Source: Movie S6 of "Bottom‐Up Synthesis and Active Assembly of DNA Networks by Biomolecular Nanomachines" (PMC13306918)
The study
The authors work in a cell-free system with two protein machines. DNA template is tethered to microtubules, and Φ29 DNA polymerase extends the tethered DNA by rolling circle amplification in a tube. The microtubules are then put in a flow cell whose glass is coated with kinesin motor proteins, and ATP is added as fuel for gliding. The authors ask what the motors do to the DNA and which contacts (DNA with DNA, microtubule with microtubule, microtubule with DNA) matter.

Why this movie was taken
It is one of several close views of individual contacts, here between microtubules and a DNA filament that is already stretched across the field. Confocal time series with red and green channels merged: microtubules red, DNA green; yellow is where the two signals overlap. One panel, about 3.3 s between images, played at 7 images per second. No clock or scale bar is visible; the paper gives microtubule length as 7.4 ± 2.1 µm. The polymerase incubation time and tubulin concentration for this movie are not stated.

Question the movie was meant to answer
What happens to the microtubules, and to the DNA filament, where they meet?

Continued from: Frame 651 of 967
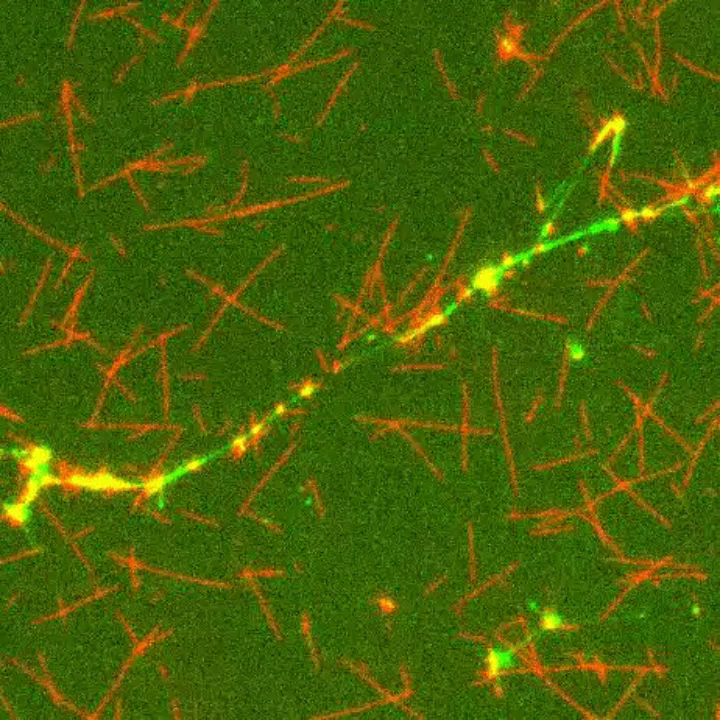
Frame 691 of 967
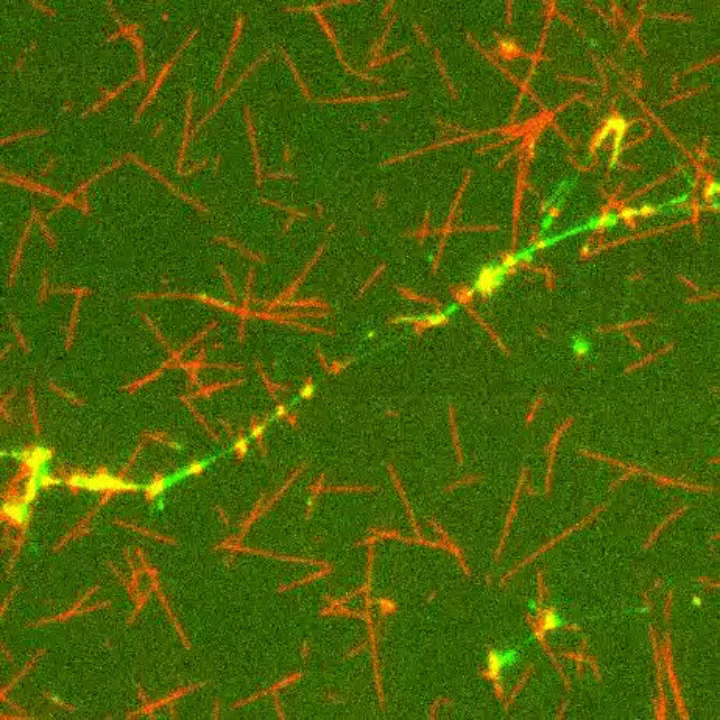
The branch to the upper cluster rearranges but does not let go. It stays stretched for most of this half-minute while kinesin-driven microtubules gather beside it in a star-like knot. Then, within one image near the end, its lower part becomes a shorter, brighter, frayed stub on the filament, probably because one of its parallel strands or the attached microtubule remnant slipped and recoiled. A very faint strand still runs from this stub to the cluster, so the branch remains linked, though thinly. The knot may have added load, but the trigger is not visible. The main filament barely shifts, so this branch probably carries little of its load by now.

Right of the central gap, the end of the thicker DNA swings by about 1 µm from the bridge line into a sideways spur, mostly within about 7 s as the microtubule crowd moves off, and then stays there. Passing microtubules probably peeled it away. A faint strand still crosses the gap unmoved, so the thin bridge is separate from this end. The parallel microtubules disperse, again arguing against lasting guidance.

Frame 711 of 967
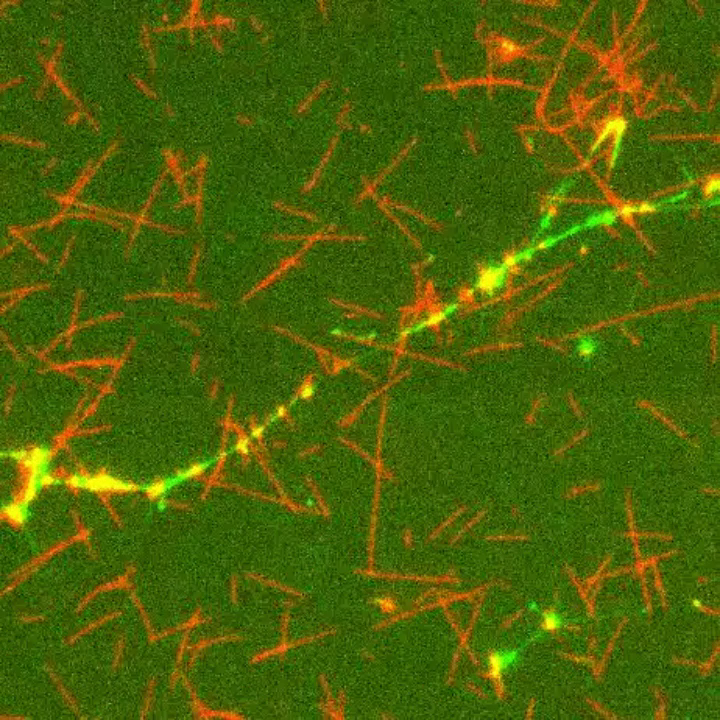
The DNA end just right of the gap swings back. It stays a sideways spur for about 10 s, then within one image returns most of the way toward the bridge line as kinesin-driven microtubules gather there in a small knot. I said it had settled as a spur, but that position was only temporary. The microtubules may have pushed it, or a side attachment let go. The thin bridge itself keeps its course beneath them.

A DNA-bearing microtubule glides steadily rightward toward this gap at about 0.6 µm/s, and by the end it overlaps the bridge without slowing, so contact there has not captured it.

The upper branch keeps its frayed stub after the star-like knot disperses, so that change was real rather than masking by microtubules. A barely detectable strand continues from the stub to the cluster, so they remain linked. Microtubules now crowd above the upper cluster without visibly moving it. The faint tether from the lower cluster, hard to see in single images, is still in place, and the left segment holds.

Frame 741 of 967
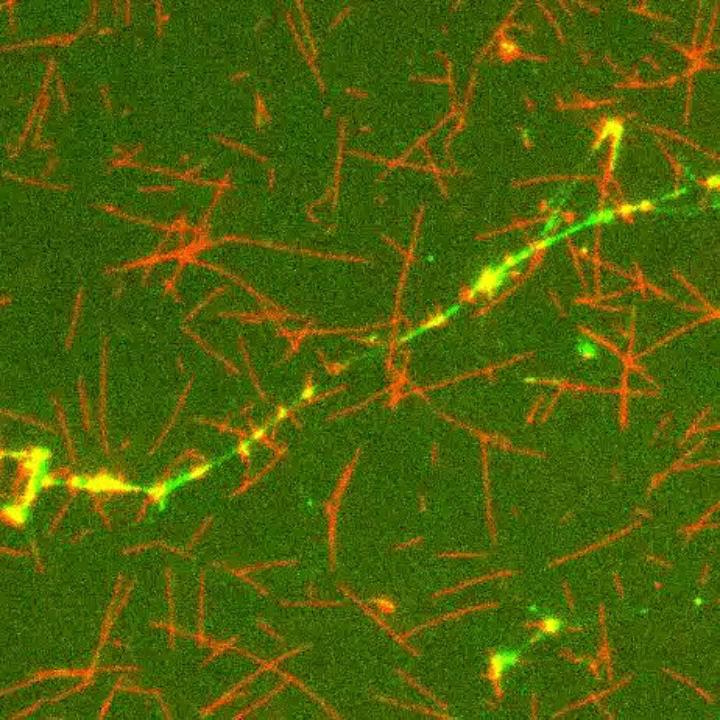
The DNA-bearing microtubule that had reached the gap is not captured. Over about 23 s, kinesin carries it past the DNA end beside the bridge at a steady 0.6 µm/s, and its trailing DNA emerges below and continues rightward. Any DNA–DNA snagging was too weak to slow the motors. The filament end stays roughly in line with the bridge, where faint signal persists, and the left segment holds.

At the right junction the outcome differs. A long microtubule comes out from beneath the upper cluster's right arm and crosses the filament at ordinary gliding speed, but stops in the last few images with its front about 6 µm beyond the DNA. Its rear still overlaps the arm, so entangled or tethered DNA there may be holding it against the motors.

Midway, the very faint strand linking the upper branch's stub to the cluster is easier to see. At the end the stub splays into a looser fan, perhaps as its strands slip apart, while the link fades but persists.

Away from the filament, microtubules form star-like knots with no visible DNA, so collisions between microtubules can probably produce such knots alone.

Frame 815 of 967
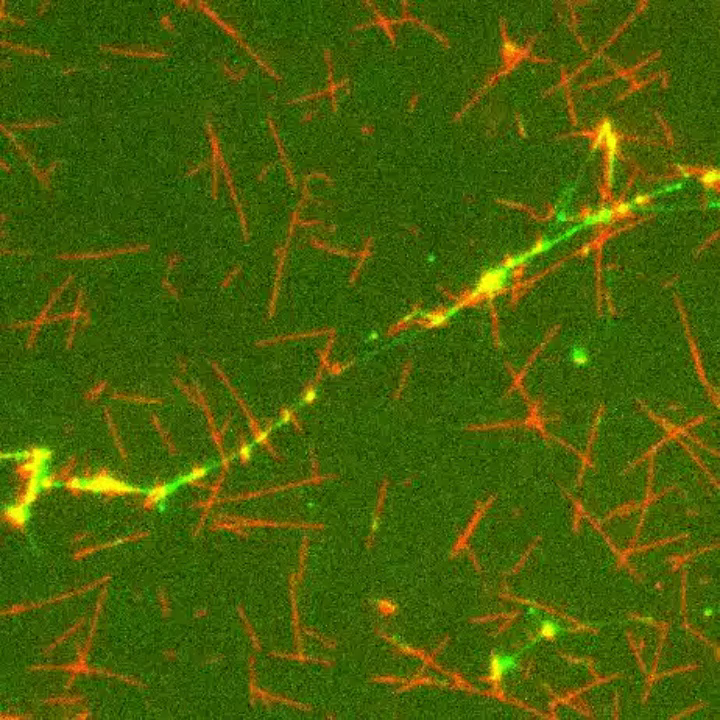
A full-length microtubule is now held at the filament, the clearest sustained capture so far. For all of these 56 s the long microtubule across the right junction keeps its place, its front creeping only about 0.5 µm when free gliding would carry it some 30 µm. Its rear lies in the upper cluster's right arm, and that DNA arm stretches by about 1 µm meanwhile. This suggests that motors pull the microtubule forward while tethered or entangled DNA resists, so the strain is loaded into the arm. Other microtubules cross the same junction and leave.

The main filament responds locally. A shallow arch near the junction straightens, and the frayed stub's base separates sideways from it but stays linked, so a lateral attachment probably slipped. The faint strand from the stub to the upper cluster continues.

The DNA end beside the gap peels away again within one image and hooks around a short microtubule remnant, which later swings closer to the filament. Kinesin pushing on that fragment could bend the loose end. A faint strand continues separately across the gap. The DNA-bearing microtubule that crossed earlier glides off rightward, and the left segment holds.

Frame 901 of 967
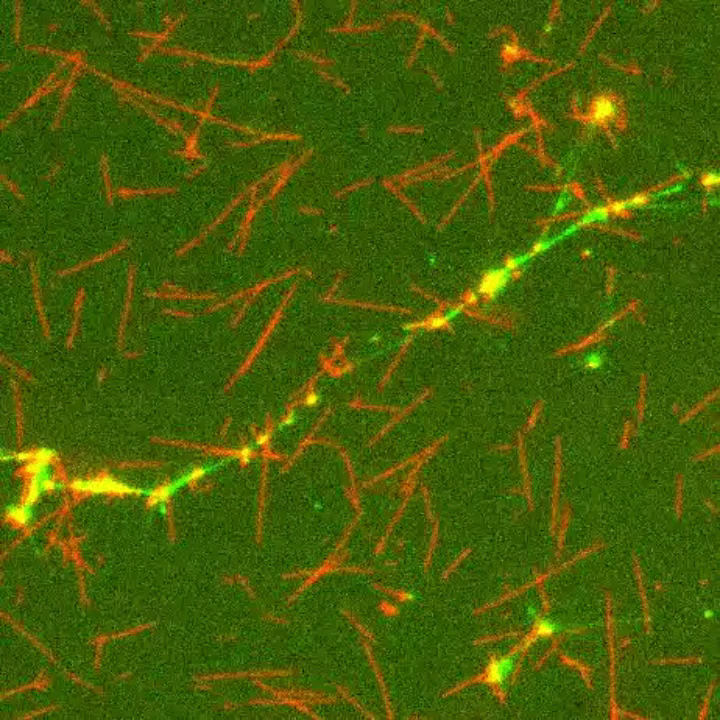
The held microtubule breaks free and the DNA that held it recoils. It stays stalled for about another 13 s, some 75 s in all, then glides on past the filament at about 0.6 µm/s. Within two images of its release the upper cluster's stretched right arm shortens by about 1.5 µm. This is the most direct sign here that a motor-driven microtubule loads DNA elastically and is then lost when the contact slips.

The cluster keeps its arch for another half-minute while drifting away from the filament. Then, over about 10 s, the arm disappears and the cluster gathers into a compact ball more than 1 µm farther off, as expected if entangled DNA recoils after losing a lower hold, although microtubules could also have wound it up. The stub's base creeps toward this cluster, suggesting that the faint link still carries tension.

Near the gap, microtubules first line up along the bridge, then clear, leaving the hooked DNA end short and nearly straight, so the hook was another reversible distortion. The bridge strand persists, while a microtubule remnant beside it ends as a small curl, probably pinned.

Below, an isolated DNA spot jumps about 0.8 µm just as the freed microtubule's rear clears it, perhaps through brief snagging. The main filament otherwise holds.

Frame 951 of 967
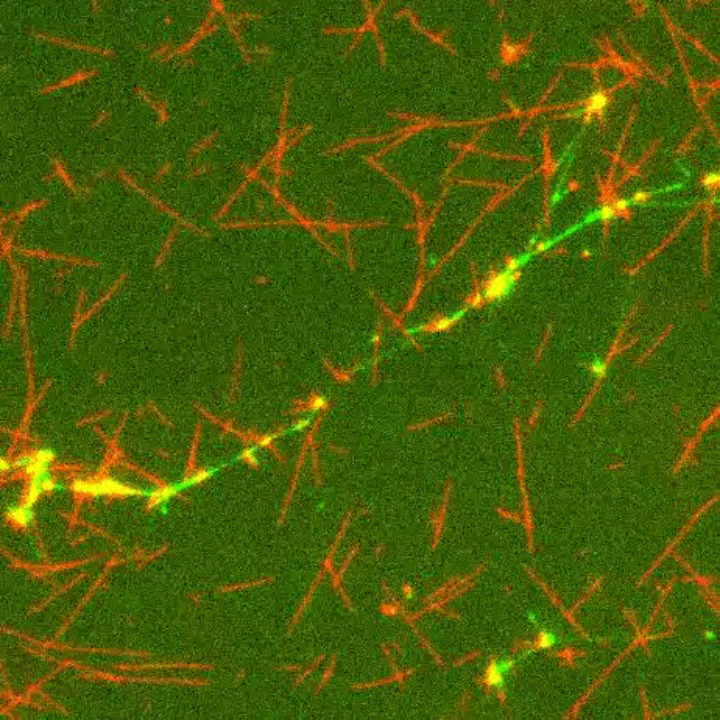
The upper cluster and its frayed strand stay mechanically linked to the filament, so last interval's collapse did not cut this branch. Over about 40 s the cluster remains compact, and fine forked DNA strands run clearly from it to the stub, whose base now sits off the main filament but joins it through a faint thread nearer the bright cluster. Its side attachments have probably slipped along the filament while tension persisted.

The gap bridge also holds: its strand persists after crossing microtubules leave, and the curled remnant opens early into a short V, suggesting that it was only partly pinned. The left segment's end and the bright cluster beyond the gap both creep rightward by about 0.4 µm. Moving together across the gap, they support a bridge that carries load, with slow yielding under tension.

Microtubules largely leave the lower cluster as its upper DNA spot settles downward. Elsewhere kinesin keeps traffic crossing, with a new star-like knot at the right junction by the end, but the main filament otherwise barely responds.

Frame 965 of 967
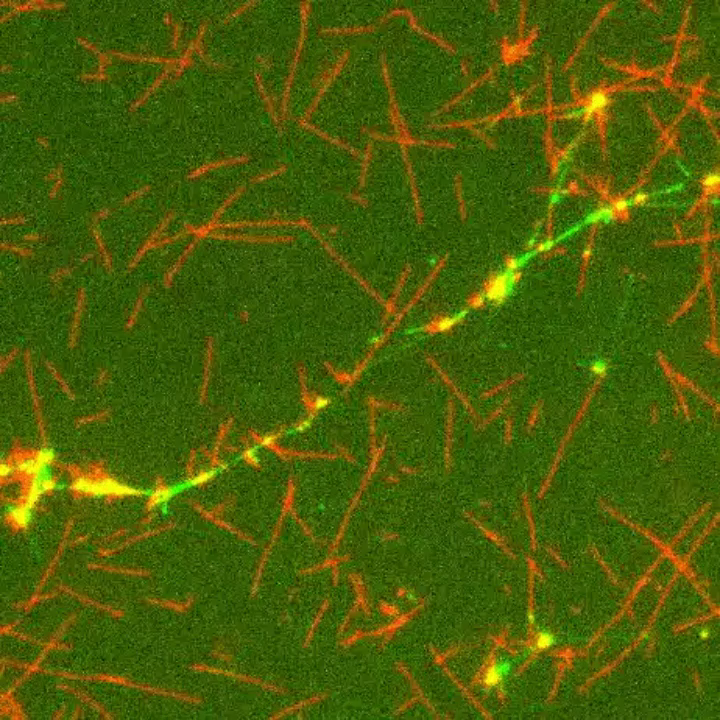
The main filament holds through this short interval of about 10 s, still in near force balance while kinesin drives microtubules across it. At the right junction the star-like knot thins. One microtubule passes down from beneath the upper cluster and emerges below the filament without visibly deflecting it, leaving only short remnants there. The gap's DNA spot and V-shaped remnant stay put as a microtubule lies obliquely over the bridge at the end.

The upper branch remains linked. Its forked strands seem to gather into a narrower line, perhaps bundling, although an overlapping microtubule partly hides them.

Below the filament, a microtubule glides past the isolated DNA spot, which stays in place, although its earlier jump shows that it is only loosely held. The faint strand above it, visible on and off since early in the movie, shows again and does not follow the microtubule, so it is a standing strand near the limit of detection rather than DNA newly swept out. Across the period followed, most contacts have ended in passage and one long microtubule was held for over a minute before escaping, while the filament has changed through occasional local slips and one failed junction.

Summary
Surface-bound kinesins spend ATP pushing microtubules over the glass, while entangled, polymerase-extended DNA forms a filament between anchored DNA–microtubule clusters. Over the 10 min followed (183 images, 3.3 s apart, in a 50 µm field; times counted from the first image), gliding microtubules repeatedly cross this filament. Most leave again, including some carrying DNA at about 0.6 µm/s, while short microtubule remnants stay along it.

The filament behaves like a tensed, entangled network. At about 1.8 min its left bend, drawn out of line, springs back as a microtubule load leaves. The right junction gives way near 2.5 min, and the middle straightens abruptly near 3 min, followed by smaller slips until about 5 min. A very faint strand across the central gap persists throughout and probably carries load. The upper branch loosens near 6.4 min but stays linked by thin strands. From about 7.1 to 8.3 min one long microtubule is held at the right junction while the upper cluster's DNA arm stretches; it then escapes, the arm recoils, and the cluster collapses into a compact ball near 9 min. By 10 min the filament is straighter and locally rearranged, between end clusters that have themselves yielded slightly.

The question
The movie answers this partly. Most microtubules pass the filament, and some pause or gather in temporary knots; lasting steering is not seen (frames 237–339, 711–741). Tethered DNA does not ensure capture or even slow the crossing (275, 741). One full-length microtubule is stalled for about 75 s and then released (741–901), so capture occurs but is rare and reversible.

The DNA filament usually withstands contact, but it bends reversibly (339, 711), straightens after local release (377, 425) and sheds a weak strand pulled by a microtubule (403). The held microtubule ties DNA stretching and recoil to motor load (815, 901). Elsewhere cause is less certain: crowding often precedes changes, but force, binding, and whether microtubules pass over or under the DNA cannot be seen.

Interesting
The filament often yields in jumps completed within one or two images, 3–7 s (339, 377, 425, 711), and sometimes in slides of 10–15 s (493, 597), separated by quiet spells. Anchors or entanglements may store motor-generated tension and then slip. I am confident of the jumps, less of the mechanism. Laser-cutting the filament, or changing ATP while tracking DNA spots, would test it.

The upper cluster's arm lengthens by about 1 µm while a microtubule is held and shortens by about 1.5 µm within two images of its release (815, 901). I am confident of the timing; a tether between them is likely but not seen. Brighter DNA labelling or calibrated force on the arm would test it.

Short microtubule pieces persist on the DNA while long ones leave (339, 545, 965). They could be tethered fragments broken by pulling, or microtubules too short to bind enough motors to escape. Retention is fairly certain, origin unknown. Marking microtubule ends and varying length or tether number would separate these. Star-like knots without visible DNA (741) suggest that collisions alone can make knots; DNA-free microtubules would test that.

